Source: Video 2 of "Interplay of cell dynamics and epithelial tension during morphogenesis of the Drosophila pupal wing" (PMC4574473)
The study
The authors film the Drosophila wing epithelium during pupal stages, tracking cells and perturbing the tissue with mutations and laser cuts, to study how cell behaviour and mechanical forces relate to wing shape.

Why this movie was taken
It compares a wild-type wing (top, labelled "WT Ecad::GFP") with a dumpy-ov1 mutant wing (bottom, labelled "Dumpy mutant"). Dumpy is a very large apical extracellular matrix protein; ov1 is a viable mutant allele. Both wings express E-Cadherin:GFP, which marks the cell junctions (greyscale). Each image is a projection of the dorsal cell layer, stitched from 24 overlapping spinning-disk tiles, filmed live at 25 °C. The hinge is on the left (proximal), the blade extends to the right (distal), and anterior is up. The two films are synchronised by the merging of the histoblast nests at about 26.5 h after puparium formation (hAPF). The printed clock runs from 15.6 to 31.9 hAPF over 66 frames, about 15 min per frame (calculated; the paper states imaging every 5 min). No scale bar is visible in the frames seen.

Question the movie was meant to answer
Does the shape of the dumpy mutant wing differ from wild type during this period, and if so, when and where?

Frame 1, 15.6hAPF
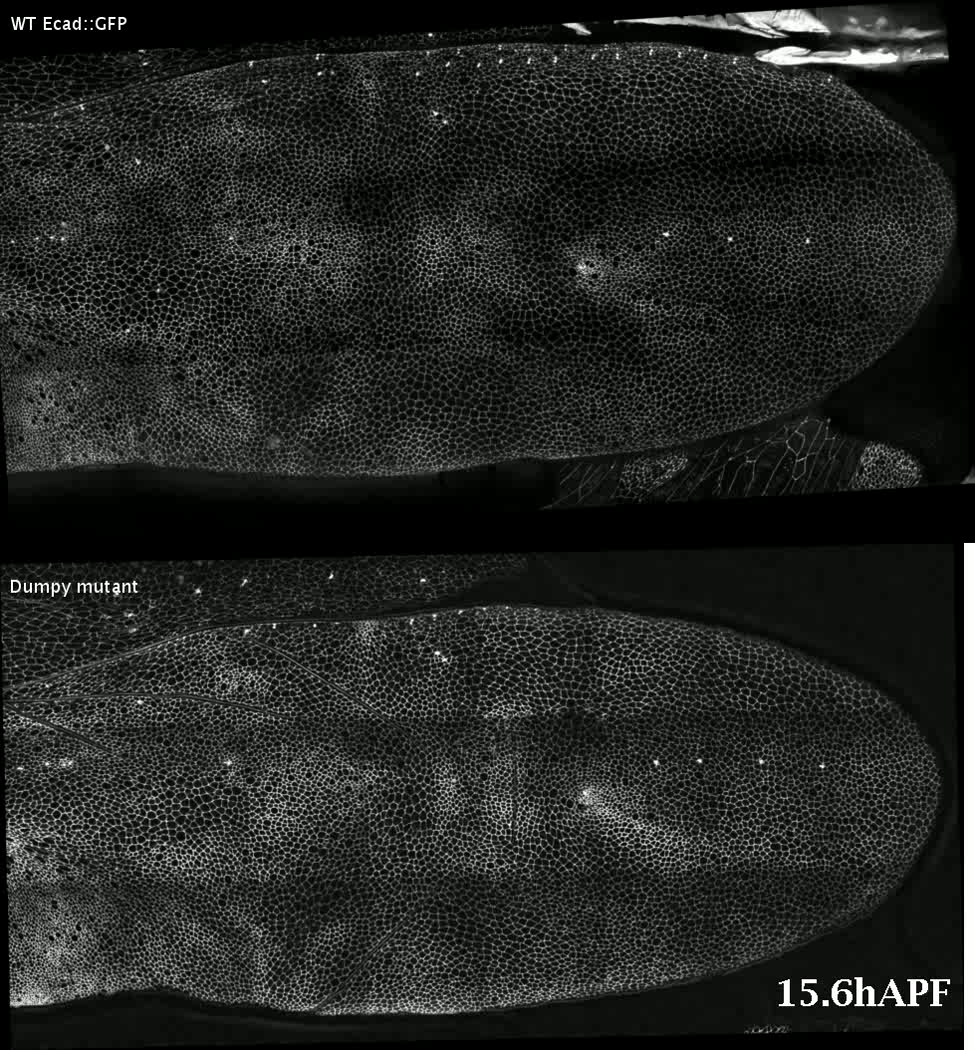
The pupal wing is a flattened sac of two epithelial sheets, and the dorsal sheet is seen here through E-Cadherin:GFP, which outlines each cell at its adherens junctions. These junctions hold neighbours together and transmit the pull of the actomyosin cortex, so a local contraction can deform distant cells. From other work, the hinge contracts during these hours while extracellular matrix links the wing epithelium to the overlying cuticle. A blade held at its margin is therefore put under proximal-distal tension, and it lengthens and narrows through cell stretching, oriented divisions and neighbour exchange. Dumpy is a candidate for that anchor, so the mutant tests what happens when the attachment is weakened. The cuticle and matrix are unlabelled.

At 15.6 hAPF, neither wing shows the consequences of strong hinge contraction. Both have a broad hinge and a long, rounded blade of similar extent, tiled by compact polygonal cells with no obvious common stretch. Bright spots along the anterior margin and in a proximal-distal row within the blade are probably developing sense organs and can serve as landmarks. The mutant tip tapers slightly more, and fine creases cross its anterior hinge, but one frame cannot tell whether these reflect lost anchorage or individual variation. Patterning and early growth appear largely intact, so a later divergence would point to mechanics.

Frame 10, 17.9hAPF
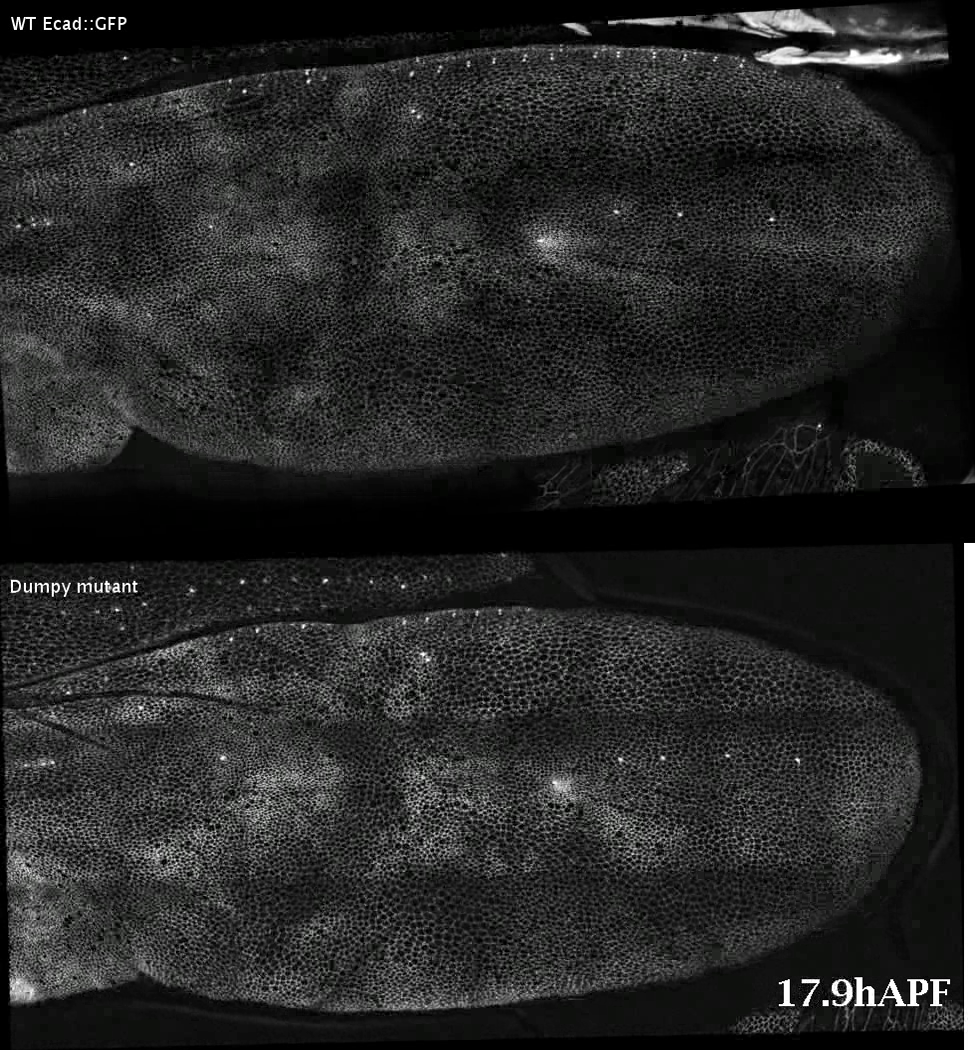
The hinge has begun to shorten and draw the blade toward it, and blade cells in both genotypes respond first by stretching along the proximal-distal axis. Cells that were evenly polygonal at the start are now visibly drawn out. The same study's cell tracking agrees that early lengthening comes from cell shape, while neighbour exchanges at this stage work against it by adding width. The sensory-organ landmarks in the mid-blade move proximally in both wings and close up on the organ nearest the future anterior crossvein, so the tissue between them is contracting.

The genotypes differ at the distal margin. The wild-type tip hardly moves, so the tissue between it and the most distal organ lengthens by about a quarter, as expected if matrix holds the margin against the pull. The mutant's third-vein organ row also spreads, by about 7% against 10% in wild type, so its margin still resists at first. From about 17 h the mutant tip slides proximally, and the tissue beyond its last organ gains only about 5%. This supports weakened anchorage, because the mutant hinge still appears to pull, though force is not measured.

Enlarged, rounded cells are scattered among smaller neighbours, especially in the proximal blade, where the mesh becomes finer. These are probably mitotic cells of the pupal division wave. A notch also deepens between posterior hinge and blade, more sharply in wild type.

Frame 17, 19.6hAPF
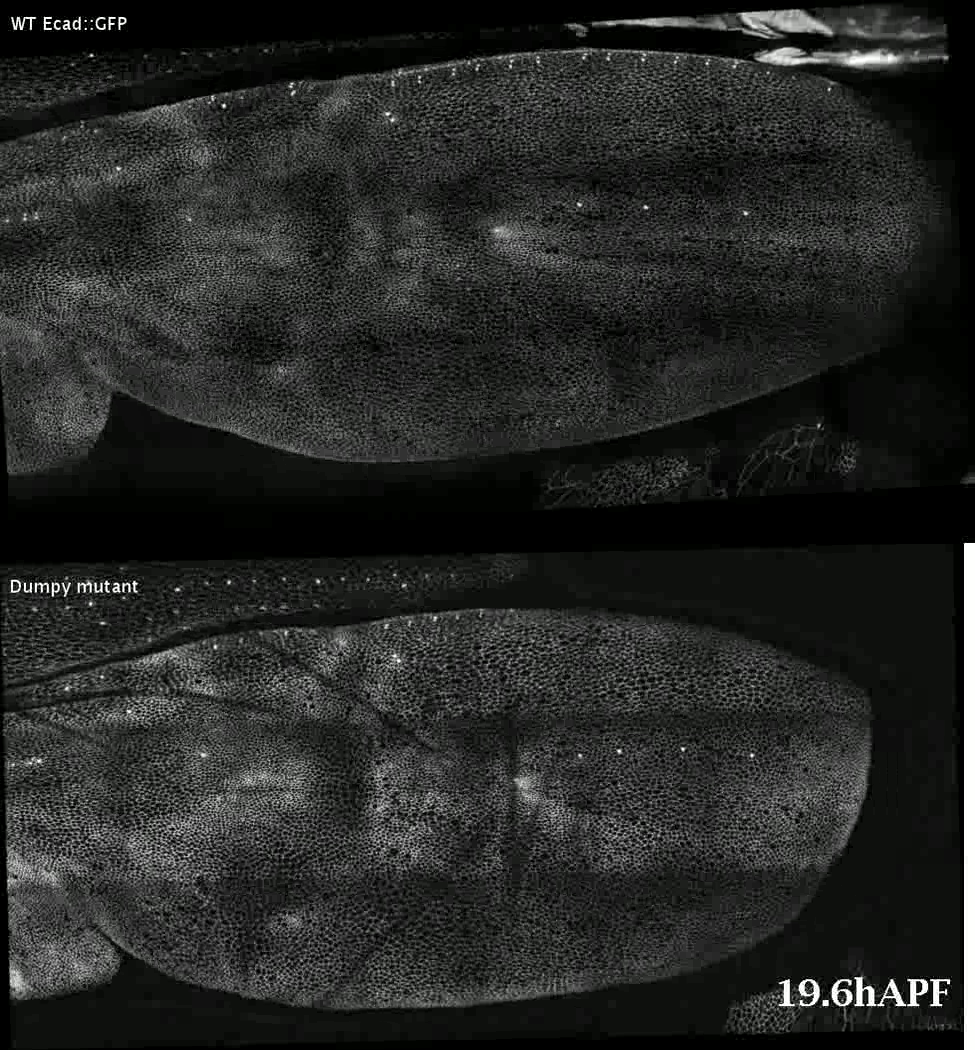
The proximal tissue keeps shortening in both genotypes, but only the wild-type blade converts that pull into length. Its third-vein sensory organs move toward the hinge and spread apart by a further 7%, while the faint wild-type tip recedes little. In the mutant, the organs travel slightly further than in wild type, and their row, which had been lengthening until about 17.9 h, now closes by about 4%. The margin retreats a little more than the organs, so the distal blade is mostly displaced but is also beginning to shorten, giving back its early stretch. This strengthens the anchorage interpretation: traction without distal resistance moves and relaxes tissue rather than stretching it.

The mutant tip also loses its rounded outline, becoming blunt with an angular anterior-distal corner. Margin retention is probably uneven, with some local attachment remaining at that corner.

A diagonal crease lengthens from the mutant's anterior hinge into the blade, perhaps because slackened epithelium or overlying cuticle is buckling. The posterior hinge-blade notch deepens in both wings, so hinge remodelling continues without normal distal anchorage.

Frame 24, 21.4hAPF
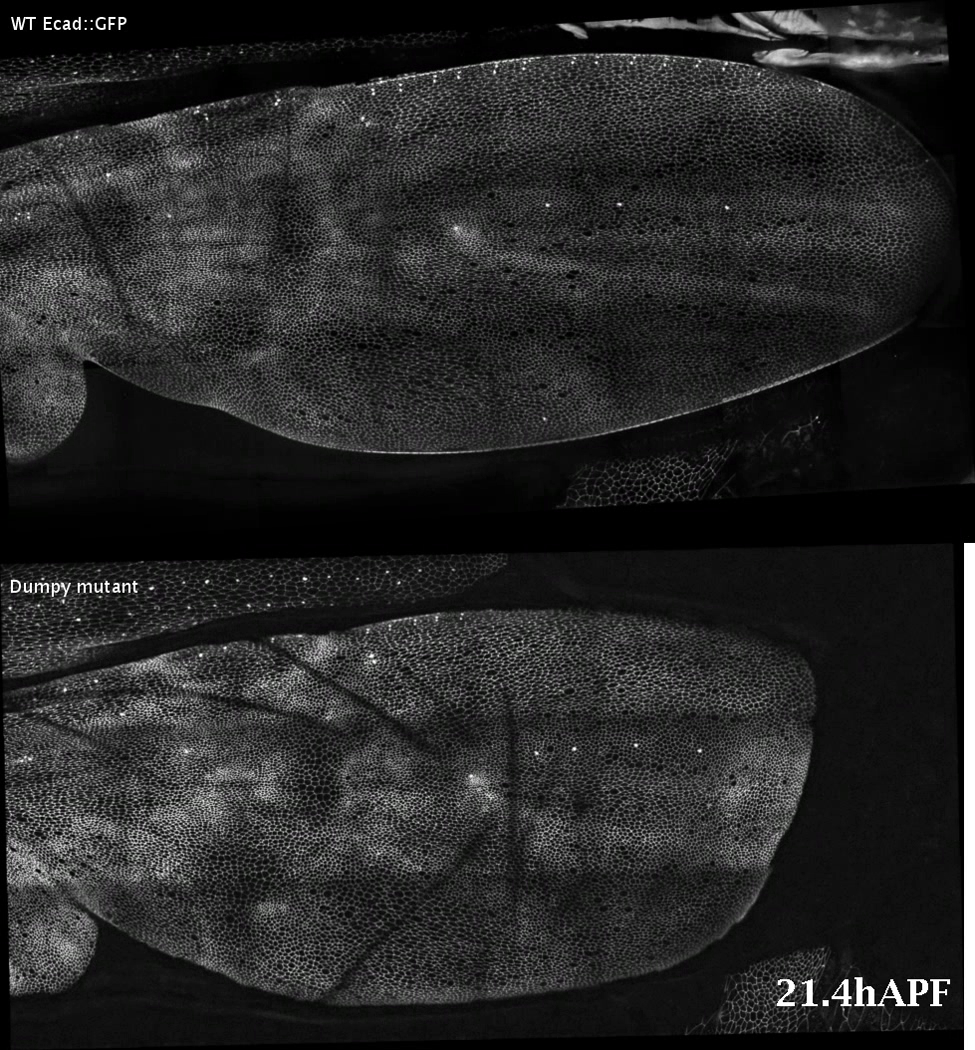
The shared proximal pull continues, and the mutant blade keeps losing length while wild type gains it. In wild type, the third-vein sensory organs move toward the hinge and separate by another 8%, while the distal margin does not follow them. The sharper tip seen now is partly better visibility, not clear outward growth. In the mutant, the tip moves proximally by slightly more than the sensory organs, whose spacing closes by about 5%, and the blade from hinge border to tip shortens by about 6%. Shortening has therefore become faster, as expected if too little anchorage remains to hold the blade stretched.

The posterior-distal mutant margin retreats furthest, leaving an oblique edge below the anterior corner, so the remaining attachment is probably uneven. Enlarged, probably mitotic cells still appear in both blades, so lost tension has not stopped division.

The mutant's diagonal and transverse creases stay nearly fixed while tissue slides past them, including the organ near the future anterior crossvein. This points to folds in the overlying cuticle, not the slack epithelium I offered as an alternative earlier.

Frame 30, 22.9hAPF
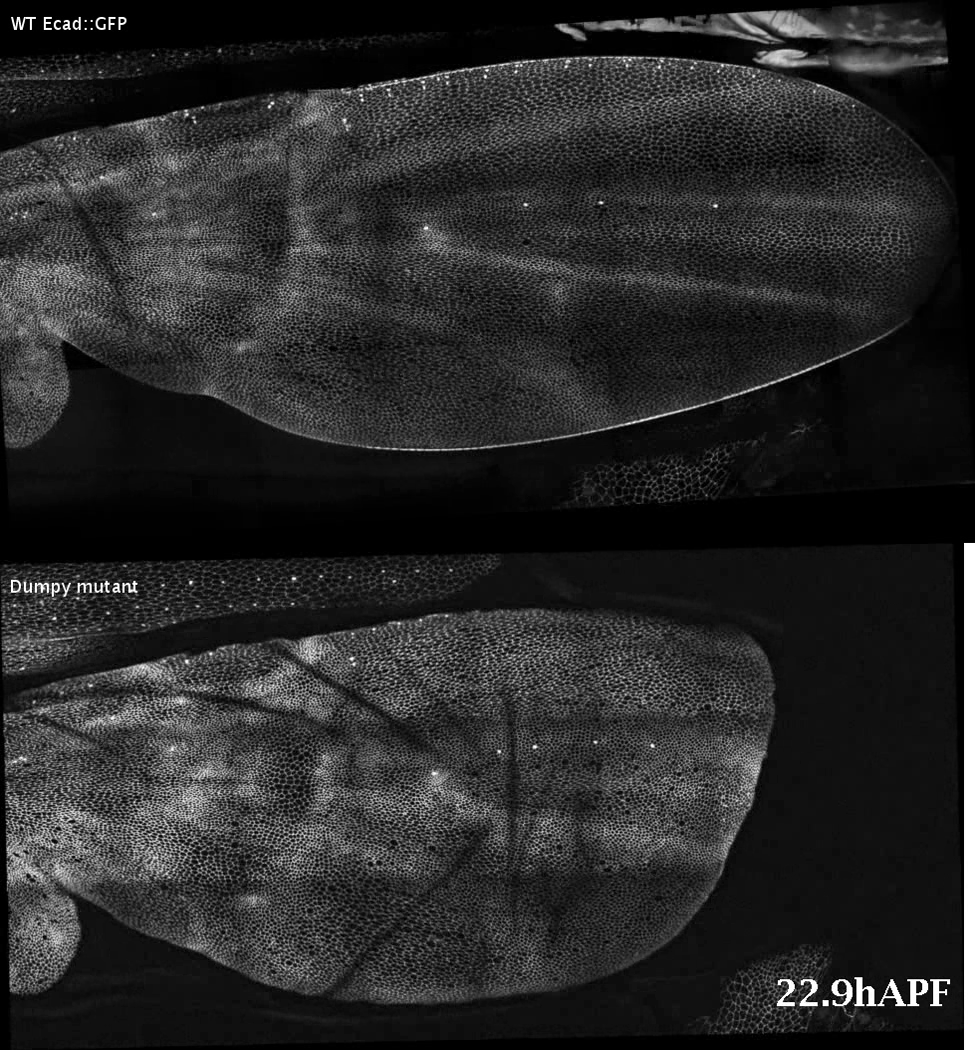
The hinge keeps contracting in both wings, and wild-type blade cells appear to be changing how they lengthen the tissue. The wild-type third-vein organ row stretches by about 6%, with its proximal organ moving twice as far as the most distal one and the tip staying put. Its division wave is ending: rounded, probably mitotic cells become sparse. In the same study's cell tracking, wild-type neighbour exchanges have by now turned to lengthen the blade, and cell stretching is giving way to relaxation.

In the mutant, tissue between hinge and blade landmarks shortens more than in wild type, so weak hinge pulling is an unlikely cause of its short blade. More likely, little resists the contraction. The mutant organ row closes by another 6%, and cells around it, still drawn out at 21.4 h, lose nearly all their common proximal-distal stretch. The anterior-distal corner now retreats with the margin, so any remaining attachment there is yielding. One mutant organ passes beneath the transverse crease, which stays put, strengthening the cuticle-fold reading.

Many rounded cells persist in the mutant, perhaps through delay. Brighter E-Cadherin stripes sharpen along wild-type provein positions, probably as vein cells constrict apically; they are less distinct in the mutant.

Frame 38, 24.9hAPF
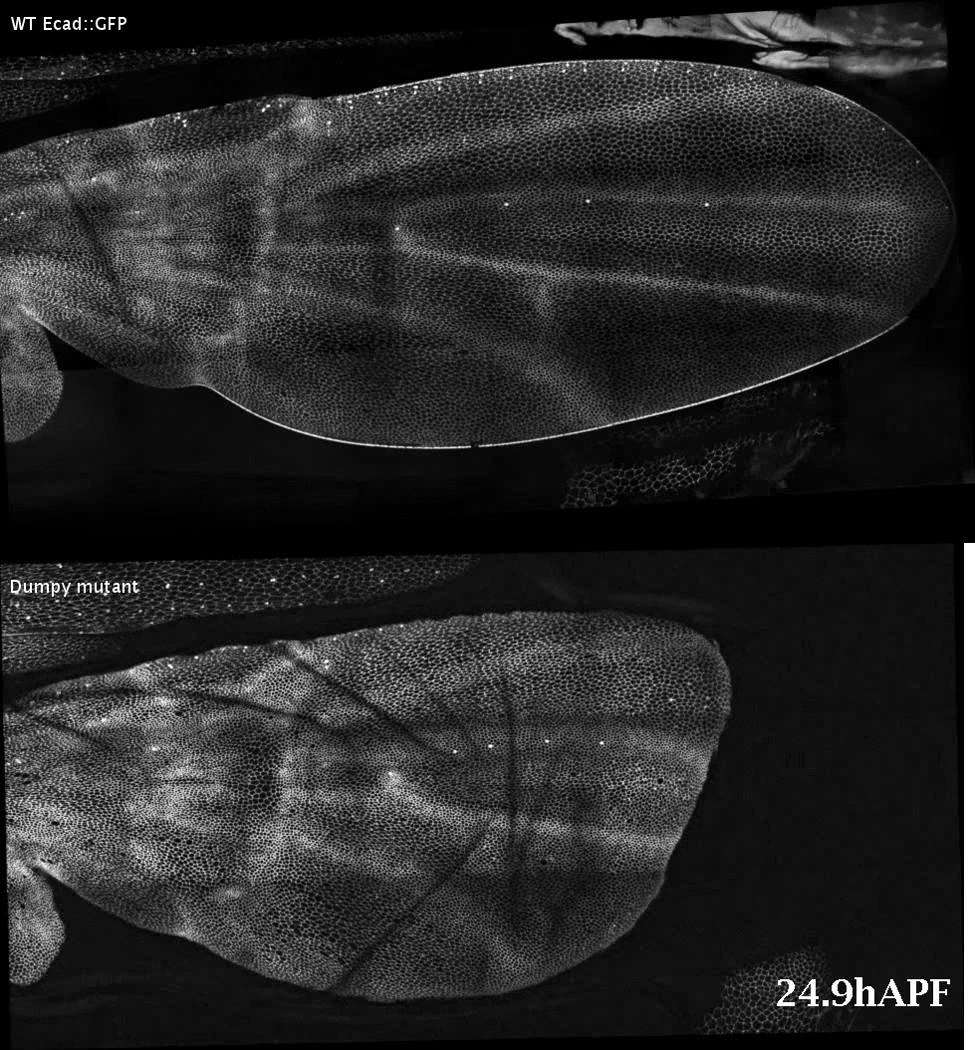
The mutant blade is still shortening while it is towed. Its distal margin moves further toward the hinge than its sensory organs, and the organs further than the hinge-blade border, so the whole blade loses about 4% of its length and the organ row closes by a similar amount. In wild type, movement within the blade fades from the anterior crossvein organ to the most distal one and the tip stays put, so the row stretches by about 5%. The mutant's angular anterior-distal corner now travels with everything else, though somewhat less than the margin behind it, so any remaining hold there is weak. A second mutant organ slides past the fixed transverse crease.

Vein patterning continues despite this. Provein stripes sharpen in wild type, including the posterior crossvein, and the fourth longitudinal vein now emerges clearly in the mutant, running shorter through its blunt blade. My earlier "less distinct" was therefore probably a delay rather than a lasting defect, so vein fate need not depend on normal stretch.

Rounded, probably mitotic cells thin out in the mutant too, persisting mainly in the distal blade around the vein stripes. In the same study's tracking, mutant divisions also fade about 1.5 h after wild type, and the turn of neighbour exchanges toward lengthening comes about 2 h later, which favours a general delay.

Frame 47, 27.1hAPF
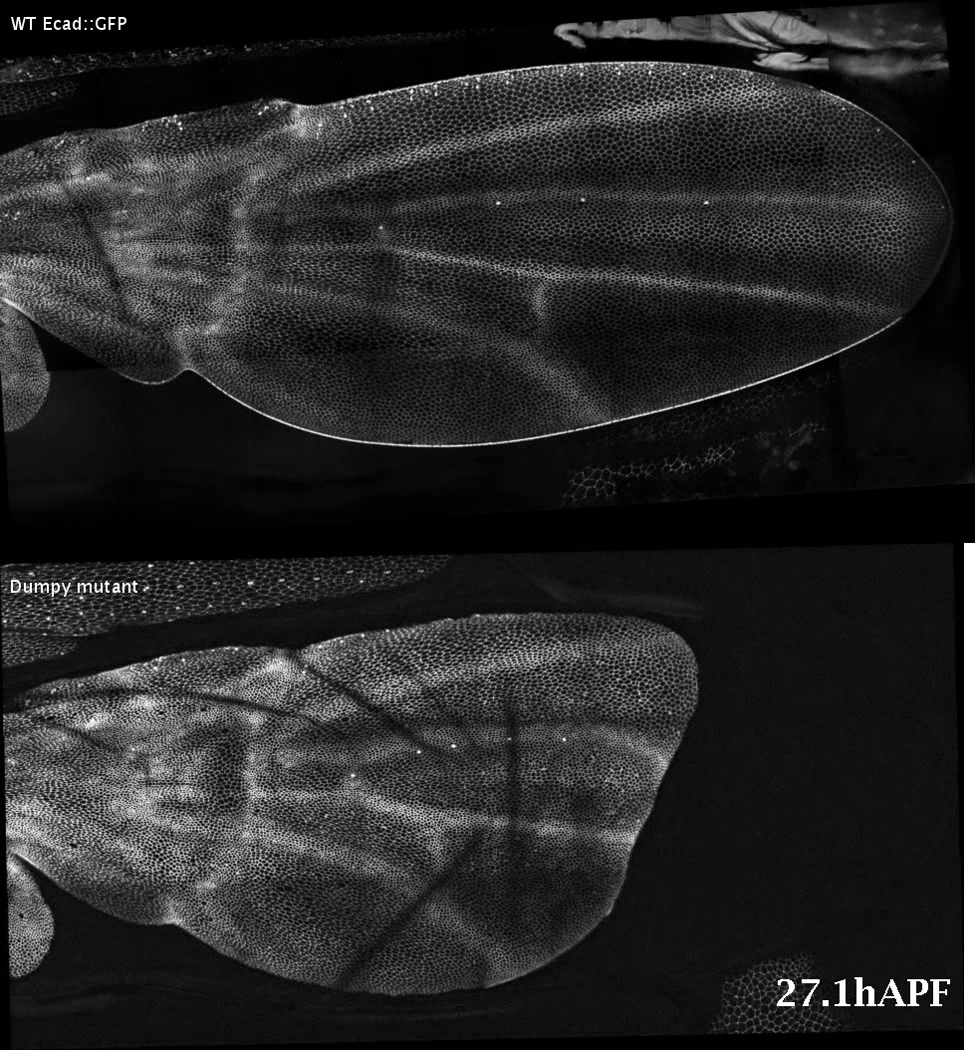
The hinge keeps contracting, but nearly all the mutant's response is now towing rather than blade shortening. Its four mid-blade sensory organs shift proximally by almost equal amounts, so their row closes by only about 1%, and the whole blade shortens by less than 2%. The blade has probably given up most of its stored stretch, but it need not be passive: in the same study's cell tracking, mutant neighbour exchanges now favour lengthening while cells change shape the other way, so the two largely cancel. The margin retreats unevenly: it moves furthest between the third and fourth veins and less at the anterior corner, making the distal edge more oblique. Either a little anterior hold remains or the posterior hinge pulls harder.

In wild type, displacement fades from the hinge-blade border to zero at the most distal organ. The proximal blade therefore lengthens and the organ row gains about 4%, while the anchored tip stays put. Blade cells still look compact, so neighbour exchange probably absorbs much of the strain. Individual exchanges are not resolved here, but the study's tracking shows them aligned with the blade at this stage.

Rounded, probably mitotic cells thin further in the mutant, and its posterior veins sharpen, supporting delay. A third mutant organ reaches the fixed transverse crease and dims beneath it.

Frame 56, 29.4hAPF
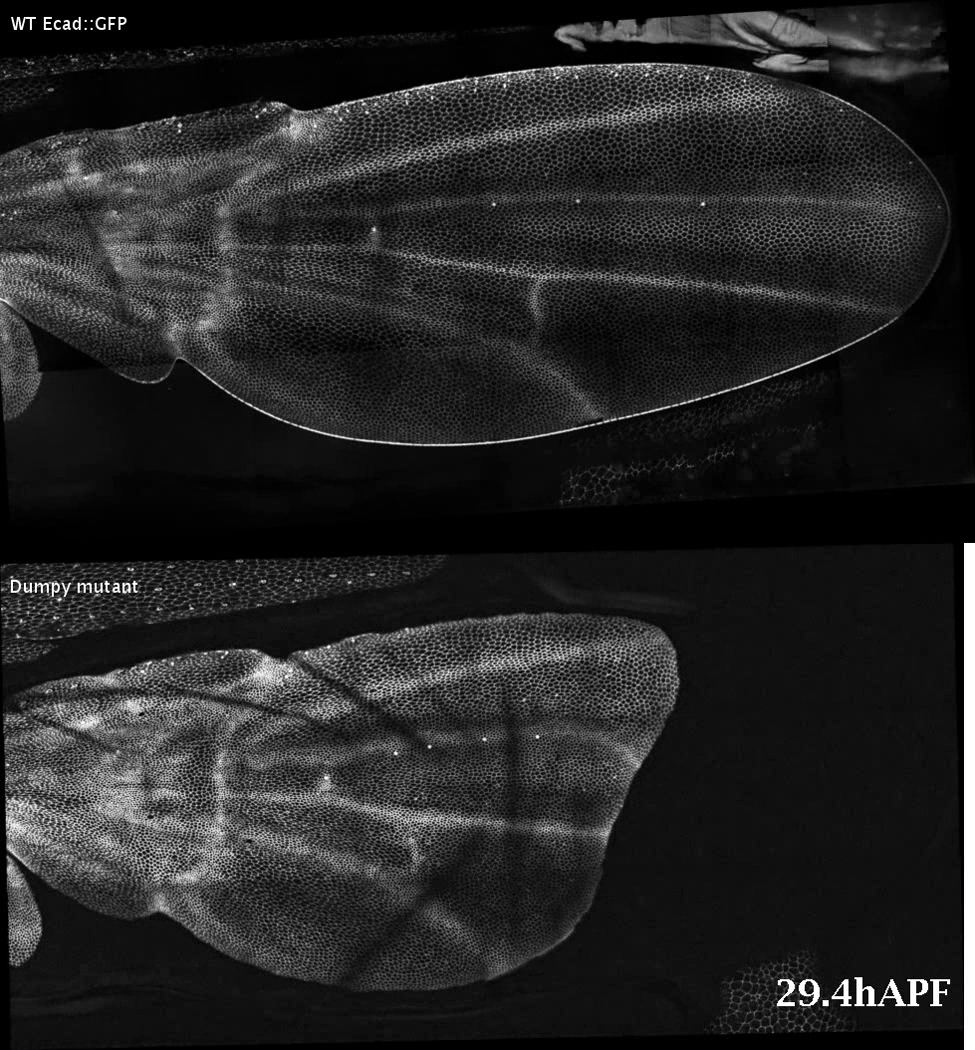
In wild type, the blade has almost stopped stretching distally. The row of sensory organs along the third vein shifts only slightly toward the hinge and keeps its spacing, while the tip barely moves. Lengthening is now confined to the proximal blade, where the hinge-blade border still pulls away from the anterior crossvein sensory organ. Probably the hinge's pull is fading, or the distal cells have reached a balance against their anchored margin.

In the mutant, the hinge-blade border travels about twice as far as in wild type and tows the whole blade, whose total length hardly changes. Within it, the proximal blade lengthens by about 3% while the organ row still closes by nearly 3%. The proximal tissue thus stretches against the drag of the blade beyond it, while the less loaded distal part keeps relaxing. The anterior corner moves less than the margin at the third and fourth veins, so the edge grows more oblique, consistent with some residual anterior hold. The organ dimmed at the transverse crease reappears brightly on its proximal side.

Veins sharpen in both wings. E-Cadherin now marks the anterior crossvein in each, and the mutant's posterior crossvein becomes clearer, so vein differentiation continues despite lost blade tension.

